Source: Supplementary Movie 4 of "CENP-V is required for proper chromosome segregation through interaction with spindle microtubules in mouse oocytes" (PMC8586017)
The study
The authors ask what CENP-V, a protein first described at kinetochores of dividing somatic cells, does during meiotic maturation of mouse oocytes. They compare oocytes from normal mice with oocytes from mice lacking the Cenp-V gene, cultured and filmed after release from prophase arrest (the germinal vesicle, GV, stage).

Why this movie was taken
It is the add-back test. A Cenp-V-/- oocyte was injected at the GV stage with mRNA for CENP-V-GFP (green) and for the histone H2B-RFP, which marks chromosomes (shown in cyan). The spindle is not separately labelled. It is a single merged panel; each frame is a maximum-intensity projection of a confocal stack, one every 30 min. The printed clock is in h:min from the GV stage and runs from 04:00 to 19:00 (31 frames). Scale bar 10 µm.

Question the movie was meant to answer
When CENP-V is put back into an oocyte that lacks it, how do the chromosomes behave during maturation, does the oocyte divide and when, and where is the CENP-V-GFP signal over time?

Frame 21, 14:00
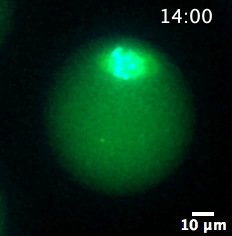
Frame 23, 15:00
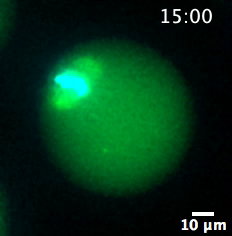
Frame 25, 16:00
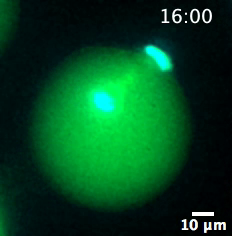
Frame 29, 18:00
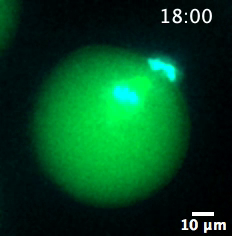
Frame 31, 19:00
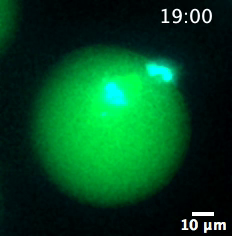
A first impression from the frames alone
The outer chromosome set shows no visible CENP-V-GFP cytoplasm around it. Frames: at 15:30 the outer set is enclosed in strong CENP-V-GFP, but from 16:00 it is a bare H2B plate on the edge of the oocyte, with no GFP-filled rounded body, although the oocyte cytoplasm is bright. Established: a mouse polar body normally receives some cytoplasm, so soluble GFP would be expected there. Inference: the polar body could be very small or compressed, could exclude or degrade CENP-V, or could lie partly outside the imaged stack. This matters because polar body formation is inferred only from H2B position.

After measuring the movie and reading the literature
Polar body looks empty, probably is not
In one oocyte the discarded chromosomes look bare, but separating the colours shows a small bulge with dim CENP-V-GFP, mostly between the chromosomes and the egg at first, so the empty look is largely a display effect and does not show that the protein is kept out, although the bulge's own cytoplasm is not proven.

After anaphase in one rescued mouse oocyte, a chromosome set appears at the surface at 16:00 and stays to 19:00. In all seven frames it looks like a naked plate beside a bright green cell. The first reader asked whether its polar body lacks cytoplasm, or CENP-V.

Three tests could not be made: there is no membrane or brightfield channel, no raw GFP stack, and no GFP-alone control. So neither closure of the polar body nor its CENP-V concentration is known.

What is seen is this. The green channel at high contrast shows an outpocketing from 16:00 that was absent at 15:30, at most 24-26 um wide and 9-11 um high. Cyan adds about equally to green and blue, so green minus blue estimates GFP. In the first three frames the result is split. Outward of the plate the colour matches chromatin alone, so the reader is right there. Between plate and oocyte, GFP is several times higher than at the same radius elsewhere, with little chromatin. That is where the contents of a small new polar body would lie if its chromosomes were at the far end, but an oocyte neck would look similar. In the last four frames weaker GFP also appears outside the plate. CENP-V-GFP around chromosomes at 06:00 gives a similar halo within 5 pixels, so part of this may be chromosome-bound protein.

Display adds to the bare look. Green is clipped over much of the plate, the oocyte's own signal falls with thickness, and at 15:30 the set lay over green cytoplasm.

Other movies help little. One wild-type oocyte with CENP-V-GFP has a dim outpocketing, cropped and without visible chromosomes. One tubulin-GFP control has a larger polar body, but tubulin collects in spindle remnants. The knockout shows none in the frames viewed.

The source paper labels such a set "PB" in Fig. 3a, where it looks equally bare, and two of three labelled polar bodies in its fixed oocytes in Fig. 4c look bare too. Published work shows that normal extrusion moulds the protrusion tightly around the spindle, with control polar bodies 41-43% of oocyte diameter; here about 34-37%.

I judge this a small or flattened polar body made to look empty by display and optics (about 75%). Nearly no cytoplasm, with only chromosome-bound GFP, is the main rival (about 18%). Exclusion or breakdown of CENP-V has no positive evidence.

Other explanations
1. Only chromosome-bound CENP-V-GFP plus an oocyte neck, with very little polar-body cytoplasm (about 18%). For: 0 of 3 early frames show GFP outside the plate; frame 5 gives a similar halo; CENP-V-GFP coats anaphase chromosomes in Supp. Fig. 2b. Against: the halo is wider than in frame 5 in frames 30-31, and GFP fills a chromatin-dim zone of 15-42 um2 in 25-27.
2. Exclusion or degradation of CENP-V (about 4%). For: the Movie 1 outpocketing is dimmer than its oocyte, 13 to 28 against 45-48. Against: that body is cropped and shows no chromosomes, so it is probably cut off in depth; GFP is present near the plate here. Degradation was never tested.
3. Part of the polar body outside the stack (about 10% as a contributor; not exclusive). Cannot be tested in a projection.
4. No completed division (about 3%). Against: an outpocketing forms and the inner set stays in an enriched GFP zone to 19:00. Closure is not shown.

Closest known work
Nearest: PMC7341875 (opened, passages read): normal protrusions are moulded closely around the anaphase spindle, limiting cytoplasm loss; control polar body width is 41-43% of GV-stage oocyte diameter. Same: a small, tight polar body, here about 34-37% of the current diameter in frames 25-27 (a different measure). Different: no CENP-V. What is left as new: nothing established. PMC6168559 (opened, passages read): spindle migration after anaphase onset drives protrusion; no CENP-V. PMC8586017 (source, opened). PMC5268449 and PMC3690527 seen as search abstracts only.

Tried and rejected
Direct GFP reading over the plate: green is clipped. Disk-opening segmentation of Movie 2 and its first circle fit picked up the scale bar or misfitted the oocyte; replaced by a check, whose Movie 2 widths (30-76 um) still include an edge shell, so only height (8-14 um) and signal ratio (0.46-0.63) are used, loosely. My first claim that the whole rim exceeds chromatin glare was narrowed after the side-by-side test in a check: it fails on the outward side in frames 25-27. The claim that the bulge has the brightness expected of oocyte cytoplasm of that thickness was dropped, since short chords are dominated by blur. Literature searches gave nothing closer.

